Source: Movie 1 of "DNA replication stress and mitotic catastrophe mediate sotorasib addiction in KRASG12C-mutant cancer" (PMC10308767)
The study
The authors grew human cancer cell lines carrying the KRAS G12C mutation in stepwise increasing doses of sotorasib, a KRAS G12C inhibitor, until they were resistant (maintained at 5 µM). They then compare resistant cells kept in the drug with resistant cells from which it has been removed, looking at growth, signalling, DNA and cell division.

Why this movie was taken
It is the drug-present condition for MIA-SR, the sotorasib-resistant subline of the pancreatic cancer line MIA PaCa-2, cultured with 5 µM sotorasib. A companion movie shows MIA-SR cells after 8 days without the drug. Single panel, grey-scale transmitted light (it looks like phase contrast; the paper does not state the mode for the movies), with no fluorescent marker. Live cells were imaged at 37 °C and 5% CO2, one image every 10 min; the printed clock runs from 0 to 390 min over 40 frames. Scale bar 50 µm.

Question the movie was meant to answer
How do resistant cells behave over several hours with the drug present, including whether and how they divide, and how long that takes?

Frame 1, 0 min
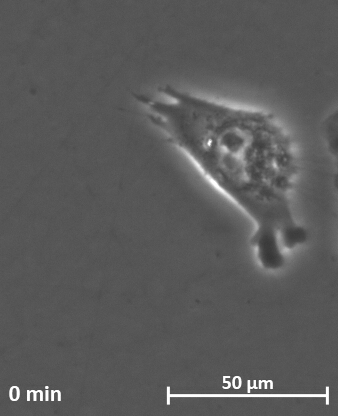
A single sotorasib-resistant pancreatic cancer cell is in interphase, spread and anchored to its substrate, with 5 µM drug present. KRAS G12C normally passes growth signals to the RAF-MEK-ERK pathway, which drives entry into the cell cycle; sotorasib bonds covalently to the mutant cysteine and holds KRAS in its inactive, GDP-bound state. In other work, resistant cells restore that signalling by routes such as KRAS amplification or upstream receptor activity, and some come to depend on the drug to keep it from running too high. The movie tests whether this line can complete division under the inhibitor, and how long that takes.

The nucleus still appears intact: a pale area holds two dark, rounded bodies, most likely large nucleoli, which disassemble as cells enter mitosis. Prominent nucleoli suggest active ribosome production, as expected of a growing cell. Granular organelles, probably mitochondria and vesicles, crowd to one side of the nucleus. The cell is about 70 µm long, with slender, finger-like extensions at one end and two thick, blunt lobes at the other. These are probably adhesive or exploratory protrusions, but one frame cannot show which end leads or whether either is retracting. Cell-cycle phase within interphase is also unreadable without a marker.

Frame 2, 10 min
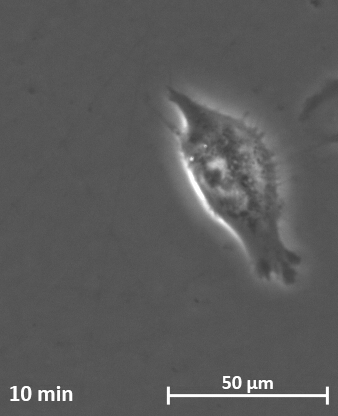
The cell is remodelling its adhesions quickly, giving a first hint of polarity. At the finger-bearing end, most extensions have withdrawn, leaving one tapered tip about 10 µm back from the earlier reach, with faint strands beside it that are probably retraction fibres still stuck to the substrate. At the opposite end, the two blunt lobes have been replaced by a broader, short-fingered margin that reaches about 8 µm further. Gain at one end and loss at the other suggest this lobed end is leading, probably through actin assembly there and myosin-driven contraction with adhesion release behind, though one interval cannot establish sustained migration.

The cell has narrowed, and the nuclear region has shifted several micrometres, partly sideways and partly toward the lobed end. One nucleolus-like body remains clear; the second is indistinct, perhaps through nuclear rotation or a focus change. The cell keeps its roughly 70 µm length, so this is not mitotic rounding, and nothing yet indicates mitotic entry.

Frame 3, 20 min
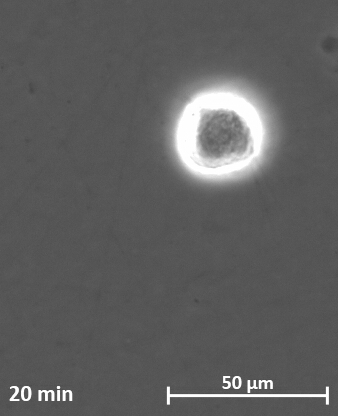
The cell has pulled itself into a ball, most likely mitotic rounding. Within one 10 min interval the roughly 70 µm spindle-shaped body became a nearly circular cell about 25 µm across including its halo, and its protrusions are gone. At mitotic entry in other cells, CDK1 activity drives focal adhesions to disassemble while RhoA-driven actomyosin stiffens the cortex and osmotic pressure rises, making room for the spindle. The strong halo fits a taller, thicker cell. A faint line on the lobed side may be a retraction fibre, which would keep it tethered.

The cell rounded up near its tapered end, so most of the withdrawal came from the lobed end; this weakens my earlier suggestion that the lobed end was leading, and the narrowing at 10 min may have been early rounding.

Nucleoli are no longer discernible in the granular interior, consistent with prophase or prometaphase, but thickness and halo could hide them. Detachment or early death could also round a cell; no blebbing is visible, and only division would settle it.

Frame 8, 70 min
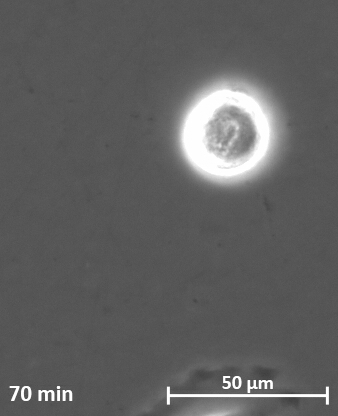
The cell is probably in prometaphase or metaphase, still holding its chromosomes together. It has stayed round for at least 50 min, about 26 µm across including the halo, with no elongation or cleavage furrow. In dividing cells generally, the spindle checkpoint holds back APC/C-driven securin and cyclin B destruction until kinetochores are attached. A wait of this length does not by itself indicate arrest under sotorasib.

The granular interior keeps rearranging, and by 70 min a narrow, pale feature roughly 9 µm long lies near its middle. It is paler than the surrounding cytoplasm, whereas condensed chromosomes more often look dark in phase contrast, so it cannot be taken as a metaphase plate; the thick cell hides what it is. The smooth, unblebbed outline argues against apoptosis, and a drift of only a few micrometres suggests the cell is still tethered.

A second cell has extended a broad margin into view, advancing roughly 10 µm in the last 10 min. Its dark, uneven edge is probably actin-driven ruffling, so this neighbour appears motile with the drug present.

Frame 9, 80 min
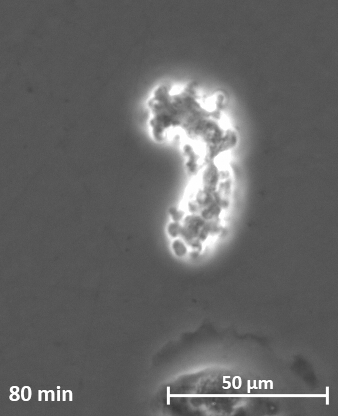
The cell is most likely dividing: between 70 and 80 min it went from a sphere to two similar-sized lobes, about 55 µm end to end, joined by a neck a few micrometres wide. This implies that the spindle checkpoint was satisfied and APC/C triggered anaphase. In dividing cells generally, the spindle then directs RhoA to the equator, where an actomyosin ring pinches the cell. The single mid-body constriction supports the mitotic reading of the earlier rounding and puts rounding to furrowing at roughly 50-70 min in the drug.

Blebs a few micrometres wide now cover both lobes. In other cells, polar blebs vent cortical pressure during cytokinesis, but these are unusually extensive, and apoptosis also causes blebbing. Neither daughter nuclei nor separated chromosomes can be made out, so respreading of both lobes is the test.

The neighbouring cell's ruffled margin advanced about another 14 µm and its thicker body followed, confirming that it is migrating.

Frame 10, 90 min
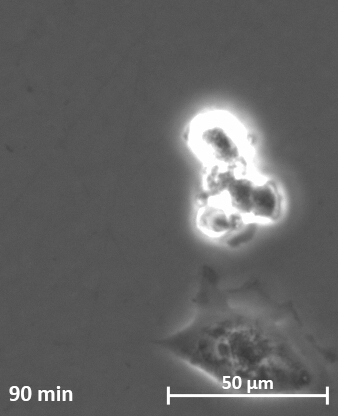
The dividing cell is settling its cortex after the violent furrowing stage. The many small blebs of 80 min have mostly gone, leaving a few larger bulges, and the pair has shortened from about 55 to 43 µm. Bleb retraction generally needs actin and myosin to reassemble under the membrane, so this favours late cytokinesis over progressive apoptotic blebbing, without excluding death.

The two halves are behaving differently. One is compact, smooth and still strongly rounded; the other is split into two bulges, with a flat, thin flap about 9 µm long at its edge, possibly a first lamella re-gripping the substrate. The bulges could be large blebs or, less likely, a third daughter from multipolar division; chromosomes are not resolvable, and neither is whether the bridge has been cut.

The neighbour has moved its whole body into view, its foremost protrusion advancing roughly 17 µm to within about 7 µm of the dividing pair.

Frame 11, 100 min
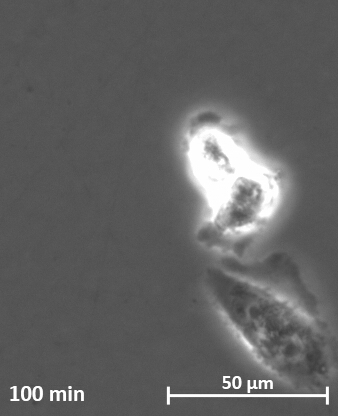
Both daughters are now re-attaching, so the cell that divided under sotorasib appears to be leaving mitosis alive. Thin, flat flaps reach past the rounded bodies at both outer ends, about 10 µm wide on the compact half and about 17 µm across on the other. They are probably actin-driven lamellae forming new adhesions as CDK1 activity falls. Their position away from the division plane is common in daughters elsewhere. This argues strongly against apoptosis.

The half that was split into bulges is now a single granular body, so those were most likely large blebs that it reabsorbed; a third daughter now looks unlikely. Two separate granular interiors remain, but the halo hides the boundary between them, so abscission, or even furrow regression into one binucleate cell, cannot be judged.

The neighbour has withdrawn its side spike by roughly 20 µm and become spindle-shaped, with a broad lamella facing the daughters only a few micrometres away.

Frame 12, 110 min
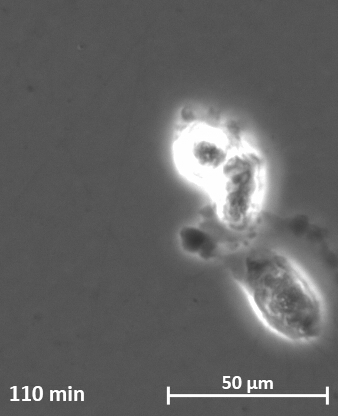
The two daughters are re-spreading at different rates. The one nearer the neighbour has drawn its granular body out from about 20 by 12 µm to a narrower 22 by 9 µm and anchors a thin sheet whose thick, dark tip has moved about 5 µm farther out. That tip is probably an actin-rich ruffle, lifted or folded where new adhesions have not yet held. Its sister remains strongly rounded, its single flap replaced by several small lobes, so it is probing without a stable lamella. The asymmetry may reflect uneven adhesion rather than unequal inheritance. The two granular interiors remain distinct, but abscission still cannot be judged.

The neighbour has shortened from about 55 to 36 µm: its rear came forward and its pointed front drew back, while its thicker, brighter-edged body suggests actomyosin contraction. A ruffled margin beside it now lies roughly 13 µm beyond the earlier lamella edge, so this is probably a migration step; contact-triggered retraction or early mitotic rounding are alternatives. The thin sheets now meet or overlap, making their ownership uncertain.

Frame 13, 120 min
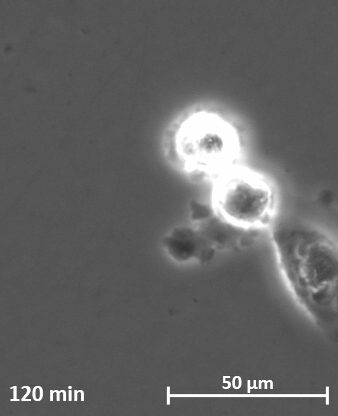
The daughter nearer the neighbour has rounded up again, its granular body going from about 22 µm long to a compact 15 µm or so, so the stretch at 110 min was not steady re-spreading. Cortical tension probably still outweighs its young adhesions. Yet its thin sheet persists, with the dark, ruffle-like tip roughly 5 µm farther out and a new small triangular flap beside it. The sister has lost its lobes and shows only a faint fringe, so it too remains weakly spread. Deep notches now flank the junction between the two spheres, making furrow regression less likely, but the junction itself is lost in the halo, so a bridge could be hidden.

The neighbour has flattened and shifted its body roughly 14 µm toward its earlier ruffled margin, partly leaving view. This supports migration over mitotic rounding, and the sheet left behind probably belongs to the daughter. The neighbour's taut, straight edge ends in a point at this daughter, suggesting lingering contact.

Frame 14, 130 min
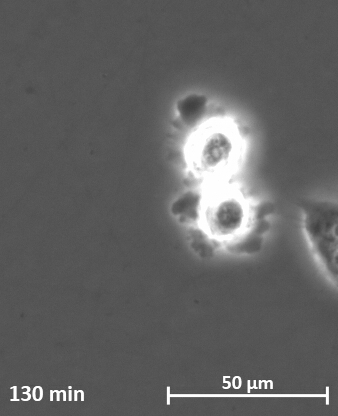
Both daughters are still rounded but now probe the substrate on several sides, so they are searching for adhesions rather than committing to one direction. The daughter nearer the neighbour has lost its long sheet with the dark tip, and four or so short, thin lobes surround its body. Its sister, which had only a faint fringe, has put out a flap about 9 µm wide at its outer end. These are probably actin-driven lamellae that form and collapse until some adhesions hold.

The first daughter's body moved about 8 µm toward where its sheet had been, swinging the pair through roughly 25° while the centres stayed about 21 µm apart. The sheet's contraction may have pulled it, or contact with the neighbour may have released. The steady spacing suggests the sisters still adhere or share a bridge; the bright junction now hides the cleft, so abscission remains unreadable.

The neighbour has withdrawn its pointed contact, leaving a gap of about 9 µm, and is migrating out of view.

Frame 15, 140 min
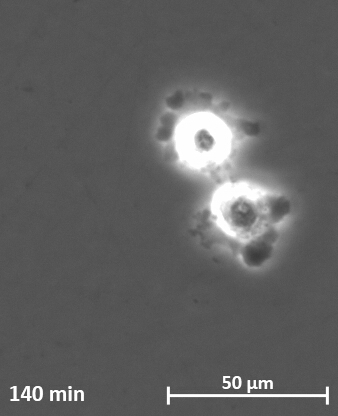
The two daughters are moving apart as separate cells, so cytokinesis has held in the presence of sotorasib. Their centres have gone from about 21 to 26 µm apart, each body shifting 4-5 µm, and the bright junction has opened into a gap of several micrometres. This makes furrow regression very unlikely. Faint granular material still spans the gap; it could be small lobes, retraction fibres or a remnant of the intercellular bridge, so abscission remains unproven.

The daughter formerly nearer the neighbour is beginning to favour one side. Two broad flaps, roughly 7-9 µm wide, now lie on the side facing away from its sister, where its halo has weakened, suggesting that the body is flattening there. Its opposite lobes have thinned to ragged scraps, probably retracting. Traction from the new lamellae may be helping pull the sisters apart.

The sister is rounder, with a stronger halo, and has swapped its single flap for several small lobes, so it still lags in re-spreading. The neighbour has left view.

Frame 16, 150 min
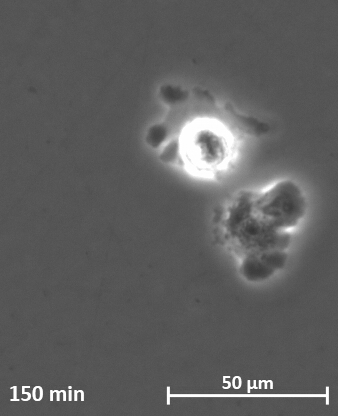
The daughter formerly nearer the neighbour has now committed to re-spreading. Within 10 min it went from a haloed ball about 17 µm across to a flat cell roughly 30 µm wide, and the loss of its halo shows the body has thinned. Falling cortical tension and adhesions that finally hold probably let actin-driven lamellae pull it down. Two broad lobes about 13 µm across, separated by a cleft, now fill the side facing away from its sister. One is plain and is probably a lamella; the other carries dark bodies, one of them ringed, so cell contents, possibly the re-forming nucleus, have moved into it and it may not be a second front. No nuclear outline is clear. Its opposite edge stays ragged and may be retracting.

The sister remains rounded, but its lobes reach a few micrometres farther, with thin sheet now spanning some of them, and its halo has narrowed. It is probably starting the same process.

The material between them has cleared, leaving an open gap with no visible bridge. That fits abscission but does not establish it, because a very fine bridge could escape detection.

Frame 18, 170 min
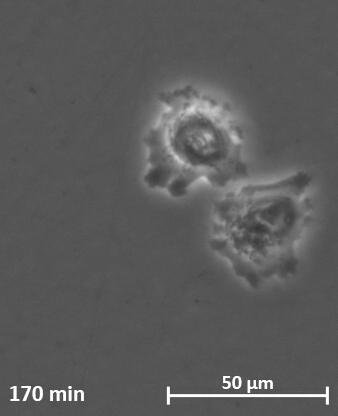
The lagging sister has now re-spread too, so both products of this division have re-attached and flattened with sotorasib present. Its haloed ball has given way to an oval body inside a thin skirt that extends all round, making the cell about 32-35 µm across. It trailed the first daughter by about 20 min, favouring a difference in adhesion timing over a defect in one cell. From rounding to two flat daughters took roughly 150 min.

The first daughter has lost its two large lobes and cleft and has thin, ragged margins on every side, so it has not polarised. A dark strip about 22 µm long facing its sister is probably a ruffled or folded edge. Inside, a smooth, curved outline lies beside clustered granules, where the content-bearing lobe was. It may be a re-formed nucleus, which would fit return to interphase and suggest that lobe carried the nucleus rather than being a front; chromosome segregation remains unreadable.

Spreading has nearly closed the gap between the sisters; their margins may touch, but no distinct bridge is visible.

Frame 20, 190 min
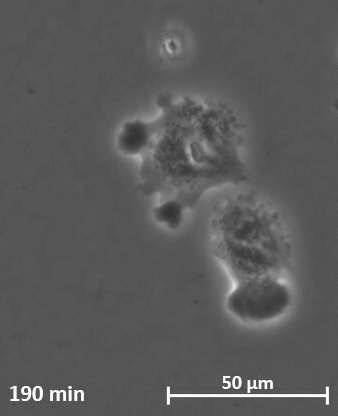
The first daughter to flatten has now polarised, concentrating its protrusion into one front that faces away from its sister. At 180 min a small dark knob at that end competed with several others. By 190 min it had become a smooth lobe about 20 µm wide, the rival lobes had gone, and the leading edge had moved about 10 µm beyond its 170 min position. The body has narrowed behind it, and the beaded opposite margin is probably a retracting rear. The lobe excludes granules, as actin-rich fronts do in other cells. A pressure-driven bleb is possible, but growth over 10 min makes this less likely.

The sister has flattened further: its rounded central body has dispersed into a granular sheet. Its three outer knobs have become two, each 8-9 µm wide, so its fronts still compete.

A clear gap now separates most of their facing margins, strengthening the case for completed abscission. Both daughters remain active under sotorasib, though nuclear integrity is still unreadable.

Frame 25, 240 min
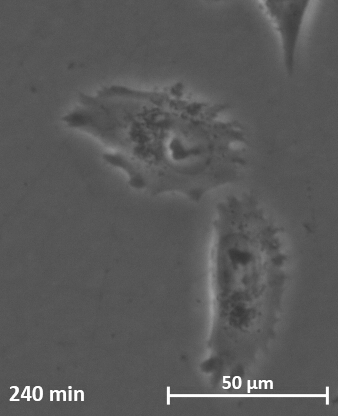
Both daughters have returned to an elongated interphase shape under sotorasib, and their nuclei are now readable. Each has a pale, bounded area with a dark, irregular body inside. In the first daughter to flatten, this body became distinct at 200-210 min and then persisted, moving about 8 µm forward as the cell lengthened, as expected of a nucleolus re-formed once CDK1 activity falls and ribosomal gene transcription resumes. In the sister, a bright crescent roughly 10 µm long has bordered this body since about 190 min, on the side facing the granules; it could be a nuclear fold or indentation. Each daughter appears to have one main nucleus, but small segregation errors remain unreadable.

Both lengthened from about 40 to nearly 60 µm, mostly by advancing the front (roughly 20 µm in the first, 17 µm in its sister) while the ends near each other stayed put. This is stretching against rear adhesions, not yet migration. The sister has resolved its competing knobs into one tapered front. In both, granular organelles gather on the leading side of the nucleus.

Another cell, possibly the former neighbour, extended a tapered process toward the sister until 210 min, then withdrew it about 15 µm.

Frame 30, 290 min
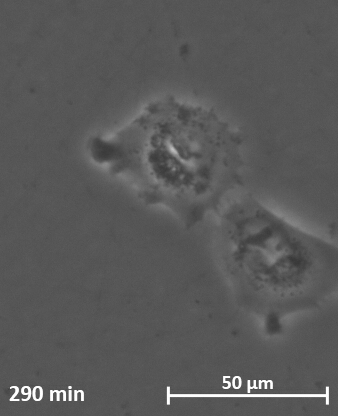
Both daughters have withdrawn the fronts they had built by 240 min, so that polarity was provisional, and the first to flatten has turned roughly sideways. Between 250 and 260 min its far end snapped back nearly 20 µm, leaving fine threads that are probably retraction fibres, as a dark knob about 7 µm wide pushed out of its flank. By 270 min the knob was a thick lobe about 13 by 20 µm; by 280-290 min it had flattened into a broad sheet running out of view. This growth, then spreading, suggests a Rac- and actin-driven ruffle that gained adhesions, though pressure could have started it as a bleb. Granules have shifted toward the new front.

The sister lost about 12 µm of its front by 250 min while its rear stayed put. It now carries a dark knob there; another, facing the first daughter, appeared and flattened.

Nucleus-like areas with nucleolar bodies persist, so both cells appear to be exploring in interphase, despite sotorasib.

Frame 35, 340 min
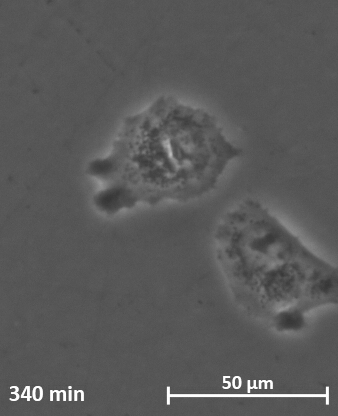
Both daughters keep building and abandoning fronts, so they explore under sotorasib without settling on a direction. Each attempt follows a similar course: a thick, dark knob flattens into a lamella, then withdraws within roughly 10-20 min. The first daughter to flatten dropped its sideways sheet as a knob about 15 µm wide swelled at 300 min, stretched along that axis to about 55 µm, then lost some 15 µm by 330 min. A new knob beside its old sideways front opened into a broad process by 340 min. The sister cycled similarly, but its nuclear region shifted only about 3 µm.

Competing Rac-driven ruffles with too few lasting adhesions probably explain this. Pressure may start the knobs as blebs; 10 min sampling cannot tell.

The first daughter's nucleolar body persists, while its granule cluster swings around the nucleus toward each new front, suggesting microtubule-linked organelle repositioning. The daughters' margins have separated by several micrometres with no visible bridge, strengthening the case for abscission. Neither shows signs of re-entering mitosis.

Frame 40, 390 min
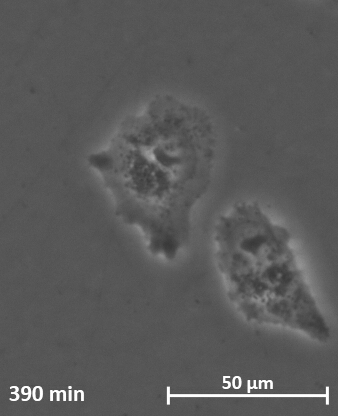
Both daughters are still alive and exploring under sotorasib about 310 min after furrowing, but their protrusive cycles yield little net movement. The first to flatten withdrew its sideways process by 350 min while its flank knob swelled to about 20 µm wide. Its rear then peeled forward, leaving fine, probably adhesive, retraction fibres, and its nucleolar body moved about 9 µm toward the new front by 360-370 min. At 380 min the front pulled back, a knob formed at the opposite end, and the nucleolar body returned almost to its starting point; by 390 min that knob had gone and the front was one tapered process. Actomyosin tension probably pulled the nucleus both ways. The granules did not follow the opposite knob, weakening my link between them and every new front.

The sister drew in to a rounder outline, then knobs on the side nearer the first daughter gave way to a tapered process by 390 min, while its nuclear region crept about 6 µm the other way. The bright crescent beside its nucleolus-like body is still present after 200 min, so it is a lasting feature, perhaps a nuclear fold.

This one cell completed division in drug; it cannot establish the line's division rate or chromosome fidelity.

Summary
A resistant cell under sotorasib, spread at 0 min with nucleolus-like bodies, had rounded by 20 min, presumably through adhesion release and cortical tension. It stayed round to 70 min; chromosomes could not be seen. By 80 min it was two blebbing lobes joined by a neck, fitting spindle-directed actomyosin constriction. The blebs had mostly gone by 90 min, arguing against apoptosis.

The daughters re-formed protrusions by 100 min but held only unstable ones through 130 min, until adhesions probably outweighed cortical tension. They separated at 140-150 min; one flattened by 150 min, the other by 170 min. Nucleus-like areas with nucleolar bodies were visible by 240 min. To 390 min both remained attached and repeatedly built and withdrew fronts, with little net movement: from 190 to 390 min the nuclear region of the first to flatten ended about 4 µm from its start, its sister's about 13 µm. A neighbour migrated past.

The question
The movie answers this partly. It clearly shows that a resistant cell can divide in two with 5 µM sotorasib present and that both daughters survive at least 310 min after furrowing. The key frames are 0-20 min (rounding), 80 min (furrowing), 130-170 min (separation and flattening) and 390 min (survival). Rounding to furrowing took 50-70 min, given 10 min sampling; rounding to two flat daughters took about 150 min. Between divisions, cells were motile or exploratory.

One division gives neither a typical duration nor a success rate. In the companion movie without drug, one division took about 90-110 min from rounding to furrowing and another about 10-30 min, so this cell falls between them and no drug effect on duration can be read. Beaded material joined the first pair of drug-free daughters for hours; nothing comparable joined these daughters after 150 min, which fits abscission. Anaphase onset, chromosome fidelity and the final cut were not resolved.

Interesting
1. Both lobes blebbed extensively at 80 min, not just at their poles, then recovered. This could mean high cortical tension or weak membrane-cortex attachment. The blebbing is certain; its cause is not, and the drug-free dividing cells also bore blebs, so it need not depend on sotorasib. Image many divisions every 30 s with membrane, F-actin and myosin reporters, comparing parental cells and drug withdrawal.

2. Thick, dark knobs repeatedly flattened into lamellae (190-390 min). Pressure-driven blebs may be converting into Rac-driven fronts. I am confident of the cycle but not the mechanism. Fast F-actin imaging, with Arp2/3, Rac or ROCK inhibition, would separate these.

3. The later daughter to flatten carries a bright crescent, about 8-13 µm long, beside its nucleolus-like body in every frame from 190 to 390 min; the other daughter shows nothing similar. It lies between the nucleus and the granule cluster. It could be a nuclear fold or indentation left by reassembly, or a segregation error; a vacuole or cell-surface fold is also possible. Its persistence is certain, its identity is not. H2B and lamin reporters, followed from mitosis, would test it.

